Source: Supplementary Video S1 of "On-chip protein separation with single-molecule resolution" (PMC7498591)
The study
The authors build a silicon-glass chip with channels 50 µm wide and about 0.65 µm deep, part of which holds a polyacrylamide gel, and image fluorescently labelled, SDS-denatured proteins in it by widefield microscopy to test whether SDS-PAGE can be scaled down to single molecules.

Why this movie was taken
It documents the sample-loading step at the T-junction, upstream of the gel. There are no cells; the sample is purified bovine serum albumin labelled with Atto647N, so bright signal is labelled protein (641 nm excitation). Single greyscale panel. The loading channel comes from the sample port at the bottom; the ground electrode port lies to the left, and the separation channel and positive electrode port to the right. A vacuum line (about 10 mbar negative pressure) and a 30 V bias (60 V/cm) are the two controls, switched during the recording; no label marks the switching. Acquired at 19.31 frames per second; field about 136 × 136 µm (about 0.267 µm per pixel). No clock or scale bar is printed.

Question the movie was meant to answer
How do the labelled proteins move and distribute among the channel arms at the junction under the pressure and voltage controls?

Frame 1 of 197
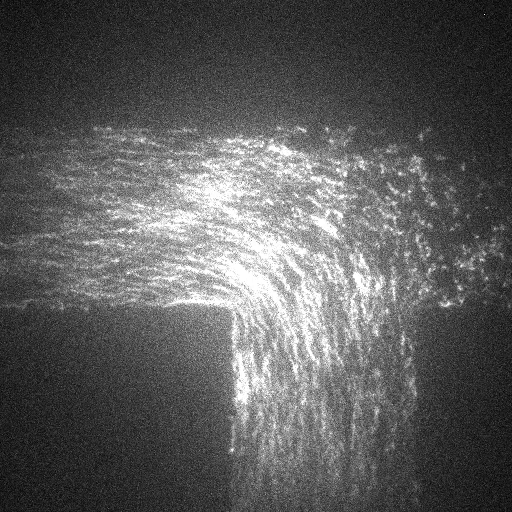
SDS-denatured, Atto647N-labelled albumin is being loaded through a T-junction: the loading channel brings it from the sample port, one arm leads to the ground port, and the other leads to the separation channel, with its gel lying beyond this view. The channel is only about 0.65 µm deep, which keeps the molecules near focus, so each bright streak or spot is probably one or a few labelled proteins. Two forces can act on them. Suction drags the liquid and everything in it, whereas the electric field pulls the SDS-coated, negatively charged albumin toward the positive electrode. The experiment asks which arm the proteins enter as these controls are switched.

At this moment the albumin appears to be carried by pressure-driven flow from the loading channel into the ground arm, because its streaks run along the loading channel and bend smoothly around the inner corner. A single frame cannot give direction, but the sample source and the bend away from the positive electrode favour this reading, with the bias off or overpowered. Streaks of roughly 5–15 µm within one exposure imply at least 100–300 µm/s. The separation arm holds sparser proteins with short, crooked traces, as expected for diffusion in nearly still liquid, probably because the gel downstream resists flow.

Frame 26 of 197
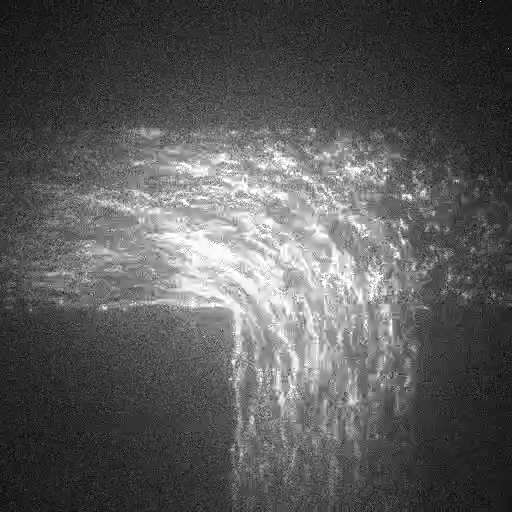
The albumin is still in the same loading state after about 1.3 s: its streaks keep following the curve from the loading channel into the ground arm. At the minimum speed estimated earlier, the stream would travel more than 100 µm in this time, so most proteins in it have probably been replaced while their paths stayed the same. That is expected for steady laminar flow in so shallow a channel. The brightest patches beside the inner corner come and go, probably reflecting uneven protein arrival, although compression now smears individual streaks.

The separation arm still holds scattered proteins without long aligned traces or an advancing front. SDS-coated proteins typically migrate at roughly 100–200 µm/s at 60 V/cm, which should draw visible streaks here, so the bias is probably off. Diffusion alone would carry albumin only about 10 µm in this interval, so this arm acts as a nearly stagnant side pocket.

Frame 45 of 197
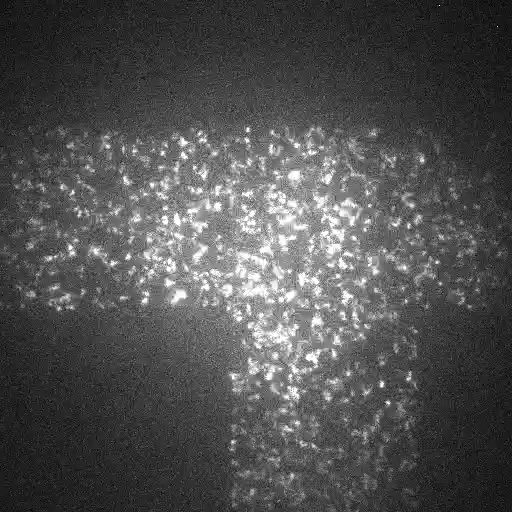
The directed stream of albumin has stopped and the proteins now move mainly by diffusion, most likely because the suction was released. Within about 0.16 s of the previous note, the streaks bending into the ground arm gave way to compact, crooked spots in all three arms, and they stayed that way for the remaining 0.8 s. In so shallow a channel viscosity removes momentum within microseconds, so the liquid halts as soon as the pressure difference is gone. Spots of roughly 2–4 µm fit the random wandering expected of SDS-coated albumin during one exposure.

The bias is probably still off: migration at 60 V/cm would draw parallel streaks toward the separation arm, and none appear. A balance between suction and field is unlikely to still every arm at once. The ground arm remains populated with the albumin already delivered, while the separation arm, whose proteins look much as before, gains no visible front. Its dimmer signal may partly reflect uneven illumination.

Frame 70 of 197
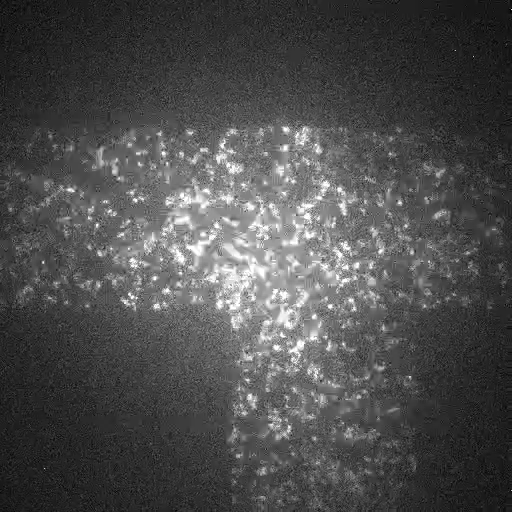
The albumin stays in the diffusive pause for another 1.3 s, with no sustained transport into any arm. Compact, crooked spots persist throughout, and all three arms remain populated. Diffusion would carry a protein only about 10 µm in this time, a fraction of the 50 µm channel width, so the distribution left by loading should largely persist. Migration at the speed estimated earlier would instead cover 130–260 µm and draw aligned streaks, which argues that the bias is still not driving the proteins.

The bright spots look somewhat sparser and dimmer by the end, including in the ground arm. Photobleaching is a likely cause, since still liquid brings few fresh molecules into the light, but compression also smooths away faint spots. A few elongated, slanted traces now appear at the junction. They could mark weak renewed drift toward the ground arm, but they lie among smeared patches and do not continue into either neighbouring arm, so resumed flow is not established.

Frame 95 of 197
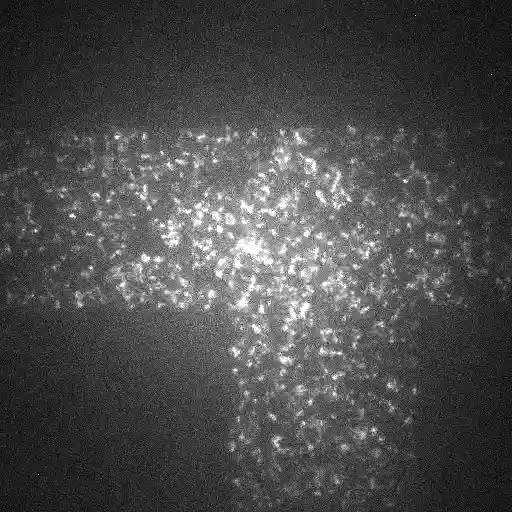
The albumin remains in the diffusive pause for another 1.3 s, with neither suction nor field visibly transporting it. Compact, irregular spots fill all three arms and rearrange without a shared direction, as expected when thermal collisions alone move each protein. The slanted traces at the junction faded within about 0.7 s and never extended into an arm, so they were probably compression smearing rather than renewed flow.

The pause has now lasted about 3.4 s, long enough for diffusion to carry a protein roughly 16 µm along the channel. That can blur local differences but cannot move the population from one arm to another, which fits the absence of an advancing front in the separation arm. The albumin signal keeps falling, but slowly: about 5% in this interval and roughly a quarter since just after the flow stopped, with every arm affected. Photobleaching of molecules held in the light therefore remains the likely cause. Most of the loaded proteins are still visible and available for the field, which shows no sign of being on.

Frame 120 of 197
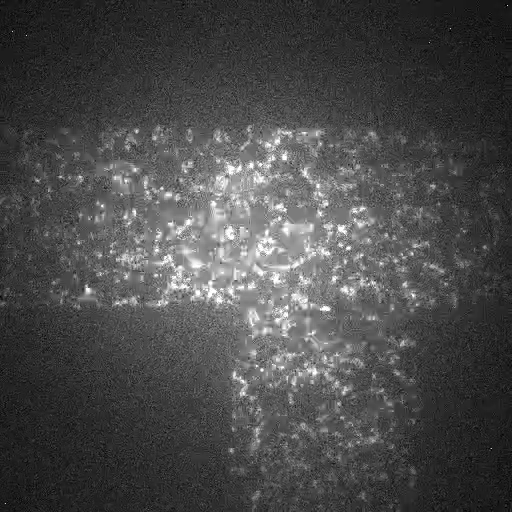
The albumin is still in the diffusive pause, now about 4.7 s long, and neither suction nor field is visibly carrying it. All three arms keep their proteins, and the compact spots rearrange without the aligned streaks or advancing front that directed transport would produce. The arc and smooth patches at the junction in the latest frame do not extend into any arm, so they are probably compression smearing, as before, rather than the start of migration.

The continual rearrangement also suggests that most of the albumin is free in solution rather than stuck to the glass or silicon, because adsorbed molecules would hold their positions. Diffusion at the rate assumed earlier would move a protein about 4 µm in 0.2 s, enough to scramble the spot pattern, yet only about 19 µm along the channel over the whole pause. The loaded population therefore loses its local arrangement while remaining at the junction, still mobile for when a driving force returns.

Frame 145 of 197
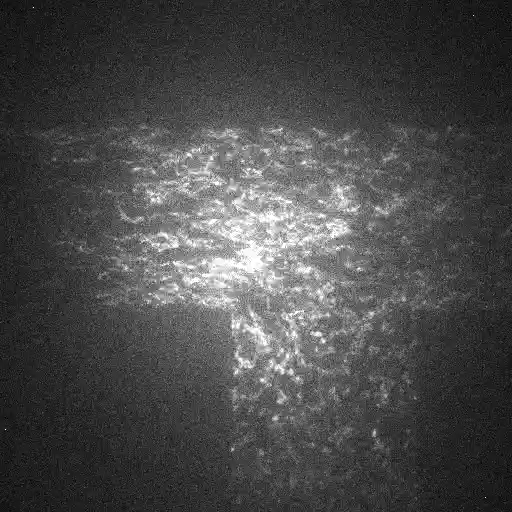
The diffusive pause has ended: the albumin is now being driven out of the ground arm toward the junction and onward into both other arms, most likely because the bias came on. About 0.3–0.4 s into this interval, streaks aligned along the ground arm replaced its compact spots, and the proteins there soon moved toward the junction at roughly 70–100 µm/s. In the last 0.2 s the far end of the arm emptied, and its trailing edge retreated at about 100 µm/s. That reverses the loading flow and matches SDS-coated proteins migrating toward the positive electrode.

Proteins already in the separation arm start drifting toward the gel at about 40–65 µm/s, while those in the loading channel creep away from the junction at roughly 15–40 µm/s, faster on the ground side. The driving force thus divides between two exits, so each should pull less than the single inlet. A field reaching the sample port could arise by leakage through the silicon, since current loss is known in silicon channels (PMC6187859); some backflow is also possible. The brightening near the junction may be fresh, less bleached albumin arriving from beyond the illuminated area.

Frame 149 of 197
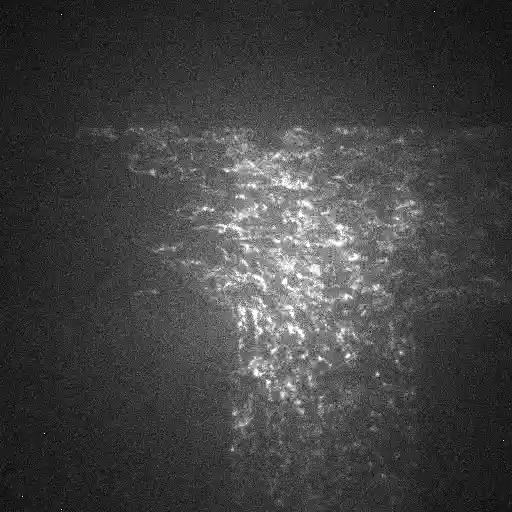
The albumin keeps leaving the ground arm and now crowds the junction and the mouth of the loading channel. In about 0.2 s, its trailing edge retreats roughly 25–30 µm, or about 125–150 µm/s, while streaks in the arm still move at about 100 µm/s, so the drive is steady or only slightly stronger. A thin remnant lags along the opposite wall. This lag fits transport that turns around the inner corner, where the path is shortest and the driving gradient steepest.

The brightest patch at that corner spreads out, while streaks aligned with the loading channel appear just beyond it. There the albumin moves away from the junction at roughly 30–50 µm/s, so part of the population is retracing its loading route toward the sample port. A branch of the field reaching that port would do this, but in so shallow a channel pressure-driven backflow would bend in much the same way. The separation arm stays dim, yet its proteins continue toward the gel at about 40–60 µm/s. The absence of a bright front there therefore reflects how few proteins it held, not a lack of transport.

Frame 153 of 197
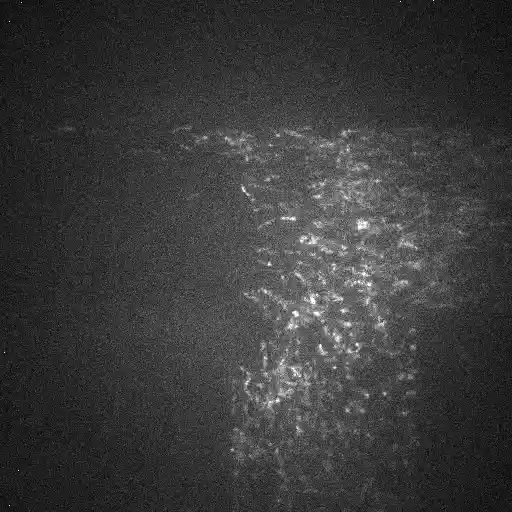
The last of the albumin is being swept out of the ground arm and across the junction, with no replacement behind it, probably because the liquid following from the ground port contains little labelled protein. In about 0.2 s the trailing edge moves roughly 20–30 µm, or 100–150 µm/s, past the inner corner; only a thin remnant lags along the opposite wall. A cleared pocket also opens just inside the loading channel beside that corner, which supports the tight turn suggested earlier.

The population splits. Part moves down the loading channel at about 30–45 µm/s near the ground side, while the crowd at the junction shifts toward the separation arm, whose mouth now holds more protein, with streaks pointing along it at about 55–75 µm/s. One inlet feeding two slower exits is what a divided field would produce. Pure backflow into the loading channel would not readily explain the shift toward the separation arm, though it may add to the other branch. The crowd also thins and dims, as expected when it spreads without resupply. Entry of the junction albumin into the separation arm has begun, but delivery to the gel lies beyond this view.

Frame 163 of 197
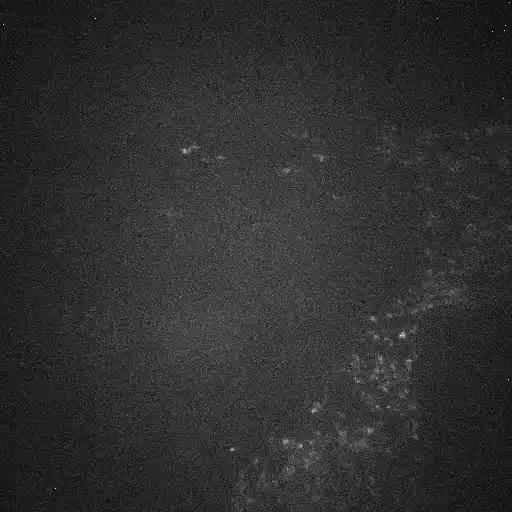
The albumin from the junction is now entering the separation arm. Over about 0.5 s, its trailing edge crosses the junction at roughly 75–90 µm/s, a speed consistent with SDS-coated proteins migrating toward the positive electrode. The crowd dims as it moves on, partly through dilution and perhaps weaker illumination there, and only sparse stragglers remain along the wall opposite the loading channel.

The loading channel clears at the same time, and in the other direction. On its ground side the rear of the population retreats about 25 µm farther from the junction, at roughly 45–50 µm/s, whereas compact spots linger along the separation-side wall. Transport divides between two exits, so the dividing path should end near the corner between them and leave a slow zone there; a thin band of protein now stretches from it into the separation arm. Clearing some 25–30 µm deep, with albumin moving down the channel, is more than field lines bulging into the mouth should produce. It points to a branch of the field toward the sample port, perhaps by leakage through the silicon, or to backflow. Some albumin is therefore being lost from delivery.

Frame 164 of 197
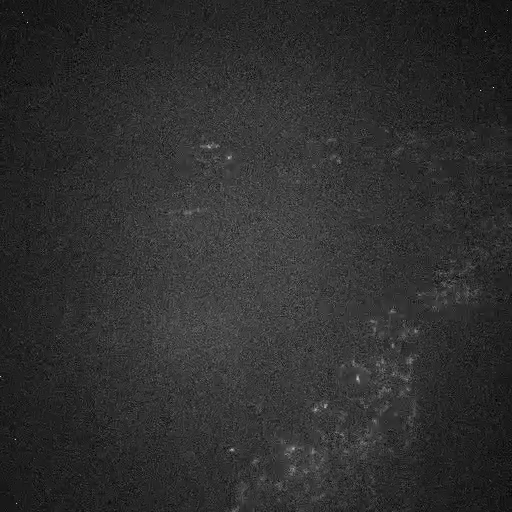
The albumin at the corner between the loading channel and the separation arm is pulling apart into two populations. Within 0.05 s the thin band linking them breaks. Its outer part becomes a loose cluster roughly 5 µm farther into the separation arm, while the rest stays in the loading channel's mouth. The last stragglers along the opposite wall draw streaks of 4–8 µm parallel to the arms and advance about 4–5 µm, or 80–100 µm/s, as expected if the field is still pulling them toward the positive electrode.

The loading-channel proteins, by contrast, remain compact spots, and several traceable ones shift by no more than about 2 µm. One such step cannot separate diffusion from the slow drift away from the junction seen just before, about 2 µm per frame at 40–50 µm/s. The population's rear does recede by a further 1–2 µm on the ground side and mid-channel, so transport toward the sample port probably continues. One spot at the ground-side wall hardly moves and may be adsorbed, though a single interval cannot settle this.

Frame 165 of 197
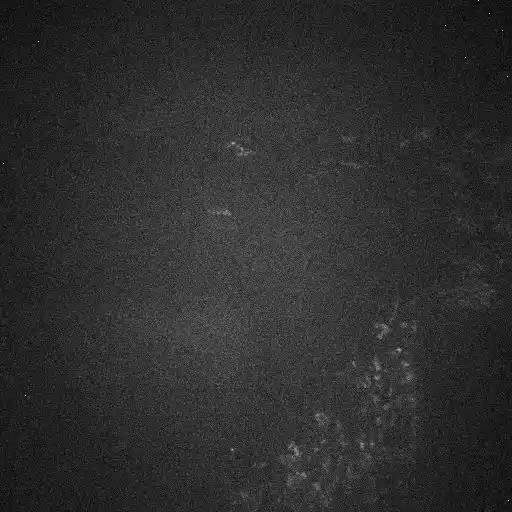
The field, or flow in the same direction, keeps pulling the junction albumin into the separation arm, while the albumin in the loading channel moves slowly the other way. In 0.05 s, the stragglers along the opposite wall advance about 6–8 µm toward the separation arm, and the cluster just inside that arm moves about 5–6 µm deeper. These shifts imply roughly 100–160 µm/s, within the range expected for SDS-coated proteins, although matching dim, changing shapes between frames is approximate.

The loading-channel proteins still form compact spots, most of which can be paired with earlier ones 1–4 µm away. Their steps scatter as diffusion requires, but on average lead away from the junction, by almost 1 µm, and the population's rear recedes about 2–4 µm on the ground side and mid-channel. Several are slightly drawn out along the channel, as slow transport toward the sample port would do. Both branches therefore widen the gap between these proteins and the departing cluster. The spot at the ground-side wall holds its position again, making adsorption to the surface more likely.

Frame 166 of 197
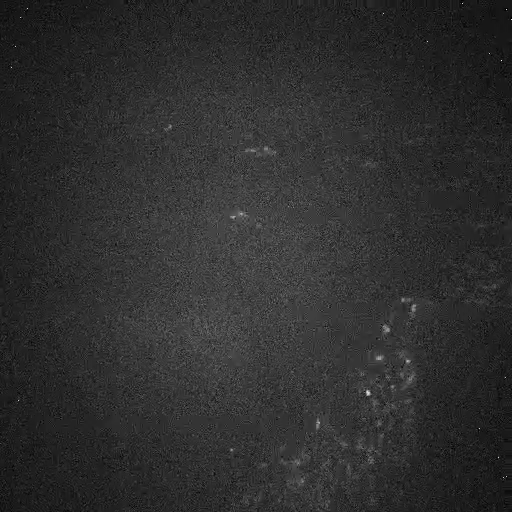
The field, or flow in the same direction, is still carrying the last junction albumin toward the separation arm: stragglers along the opposite wall and at mid-channel each advance about 4–5 µm in 0.05 s, or 80–100 µm/s, with little sideways shift. Another small straggler now appears behind them on the ground-arm side, so the ground arm is nearly but not completely exhausted. The cluster inside the separation arm has thinned, leaving a short streak along the arm.

Most traceable loading-channel proteins shift only about 1–3 µm, again with a slight average drift away from the junction, so the slow clearing toward the sample port continues. At the channel's mouth, however, two compact spots now sit about 5–7 µm nearer the junction than the closest earlier pair. If they are the same molecules, proteins beside the separation-side wall lie on the other side of the dividing path and are being drawn into the separation arm, but compression and uncertain matching leave this tentative. The ground-side wall spot stays put again, which strengthens the case for adsorption.

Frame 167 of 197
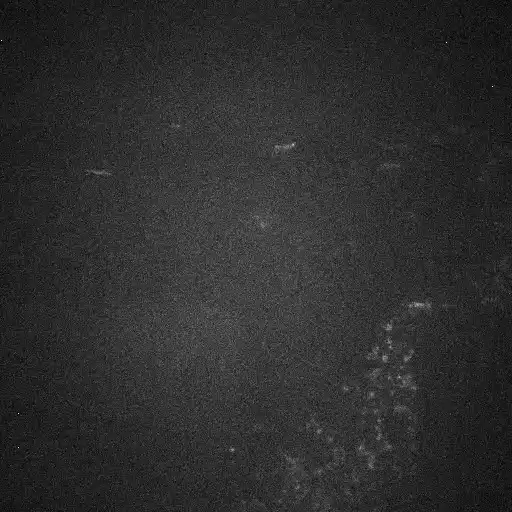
The field, or flow in the same direction, now appears to draw albumin from the separation-side corner of the loading channel into the separation arm. At that corner, two compact spots give way to a streak about 6 µm long aligned with the arm. It supports my tentative suggestion that proteins at the mouth were being drawn out, although the two spots cannot be matched individually. Proteins deeper in the loading channel remain compact; those that can be paired mostly shift about 1–2 µm, on average away from the junction, and the rear of the population keeps receding. Only proteins beside the corner thus join the separation arm, while the rest continue slowly toward the sample port, as expected on either side of a dividing path.

Most junction stragglers advance about 5–7 µm, or 100–135 µm/s. A new streak in the ground arm, about 7 µm long, shows that this arm still releases occasional proteins. The ground-side wall spot again stays put, consistent with adsorption.

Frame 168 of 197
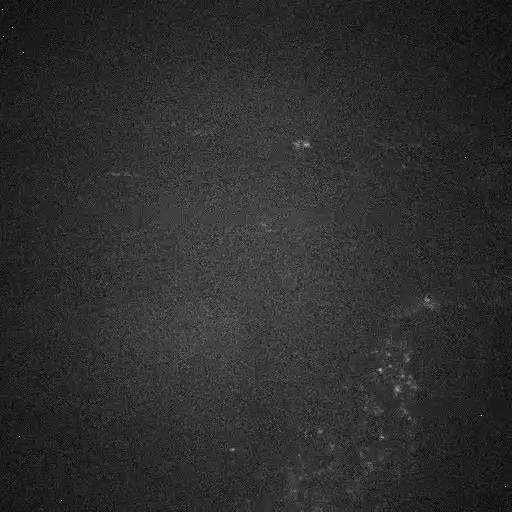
The field, or flow in the same direction, appears to be drawing another protein from the loading channel's separation-side corner toward the separation arm. The uppermost compact spot at the mouth is gone, and a dim trail now leads from there toward that corner. This fits a few proteins still being captured beside the corner, although the trail is near the noise and the pairing is uncertain. The corner streak contracts into a compact cluster only about 3 µm farther along, or roughly 55 µm/s, as expected where the driving force is still weak next to the dividing point.

Most stragglers nearer the opposite wall advance about 4–8 µm, or 75–150 µm/s, including the one recently released from the ground arm. A faint mid-junction protein moves only about 1 µm, but it had covered 4–6 µm in each of the two previous steps, so diffusion or uncertain matching is likelier than a weaker pull there. Deeper proteins in the loading channel stay compact with small, mixed shifts, too small in one step to show the slow drift down that channel. The ground-side wall spot remains fixed, consistent with adsorption.

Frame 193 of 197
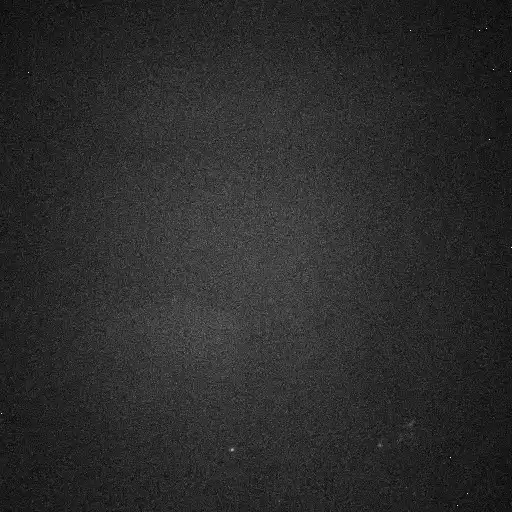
The loading channel has now nearly emptied, as most of its visible albumin drifts away from the junction toward the sample port. Its rear recedes at roughly 30–50 µm/s on the ground side and mid-channel, leaving the population confined by about 0.7 s to a thin column along the separation-side wall. There transport is slowest: some proteins creep deeper, while a few near the mouth turn the other way and leave past the corner, where a faint late streak points into the separation arm. This fits a driving force divided between two exits, with its stagnant point near that corner. The column then loses its end nearest the mouth, leaving a few spots about 20–30 µm deep. A branch of the field reaching the sample port, perhaps by leakage through the silicon, would explain the sustained drift; slow backflow cannot be excluded.

Meanwhile, the last obvious ground-arm protein crosses the junction into the separation arm, covering about 80 µm at roughly 120 µm/s. It slows from about 130 to 100 µm/s as it passes the branch, as expected where the field divides. The ground-side wall spot stays fixed and bright for 1.3 s, making adsorption well supported.

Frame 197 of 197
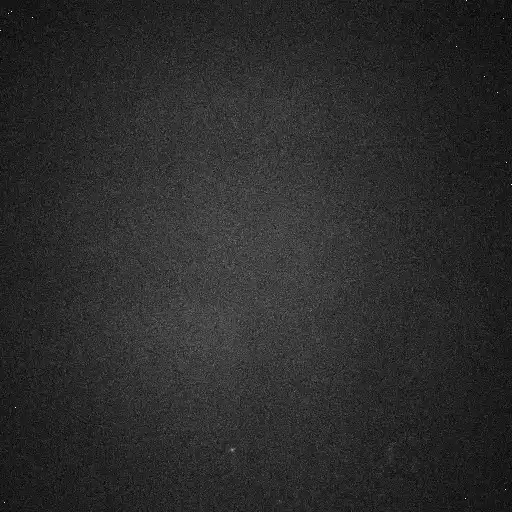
The junction is now essentially exhausted of mobile albumin, and only a few molecules remain deep in the loading channel near its separation-side wall. Over the last 0.2 s these spots shift a few micrometres in mixed directions without a shared drift, as diffusion would allow, and dwindle to one faint smear. The others may have left, bleached or faded into noise. With no clear protein crossing the junction or either arm, the movie can no longer show whether the field is still on. The broad glow is probably uneven illumination of background rather than albumin.

The ground-side wall spot holds its place again, as adsorbed protein would, and a much fainter speck deeper in the channel may be another.

Overall, suction-driven loading filled the ground arm, the pause in flow left the proteins there, and the probable bias then swept them across the junction. Many entered the separation arm, but a substantial share moved back down the loading channel toward the sample port, so part of the loaded sample was lost. Arrival at the gel lies beyond this view.

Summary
SDS-coated, Atto647N-labelled albumin moved through the T-junction in three phases, set by liquid flow, diffusion and, most likely, the electric field. From 0 to about 1.4 s, proteins streamed at 100 µm/s or more along curved paths fitting suction from the loading channel into the ground arm (frame 1). The flow then stopped within about 0.2 s, probably because suction was released, and for roughly 5 s the albumin only diffused, staying in all three arms while dimming slowly, probably by photobleaching (frame 95). At about 6.5 s, directed transport began in every arm, probably because the bias came on. Proteins left the ground arm at about 70–150 µm/s and split at the junction (frame 153): one branch entered the separation arm at about 40–75 µm/s, the other moved down the loading channel toward the sample port at about 15–50 µm/s. The loading channel cleared from its ground-side wall, and by 10.2 s almost no mobile protein remained visible (frame 197).

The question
The movie answers this largely. It shows curved streaming between the loading channel and ground arm (frames 1–26), a diffusive hold in all arms (frames 45–120), then sweeping from the ground arm into both the separation arm and the loading channel (frames 127–193). Switching is unmarked, so which control acted when is inferred; the authors' caption gives the same order, pressure off and then bias, and attributes the movement toward the sample port to leakage through the silicon. The frames show that movement but cannot tell a leaking field from slow backflow. They also do not show what fraction entered the separation arm, or whether it reached the gel.

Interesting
First, the population divides, with a slow zone beside the separation-side corner of the loading channel (frames 153–180). One inlet at about 100 µm/s feeds two slower exits, as a field shared between two arms of similar size would. Sample is therefore lost during injection. The drift is clear, its cause less so. A neutral tracer dye, a thicker insulating oxide or an all-glass copy of the chip, and measured port currents would test leakage against backflow.

Second, one spot on the loading channel's ground-side wall appears at the same place in frames 1, 95, 153, 166 and 197, about 10 s, through flow and bias. I am confident it is immobile, but its persistent brightness suggests several dyes, an albumin aggregate or a fluorescent wall defect rather than a single protein. Bleaching-step counts, and imaging the chip before loading and after an SDS wash, would separate these.

Third, albumin brightened in the ground arm and junction as directed transport began (frames 135–145). Fresh, less bleached molecules arriving from outside the illuminated area could explain this, and so could salt-dependent stacking. The brightening is modest and stays below the level during loading, so I favour fresh molecules, with moderate confidence. Repeating with lower laser power and matched buffers would help.

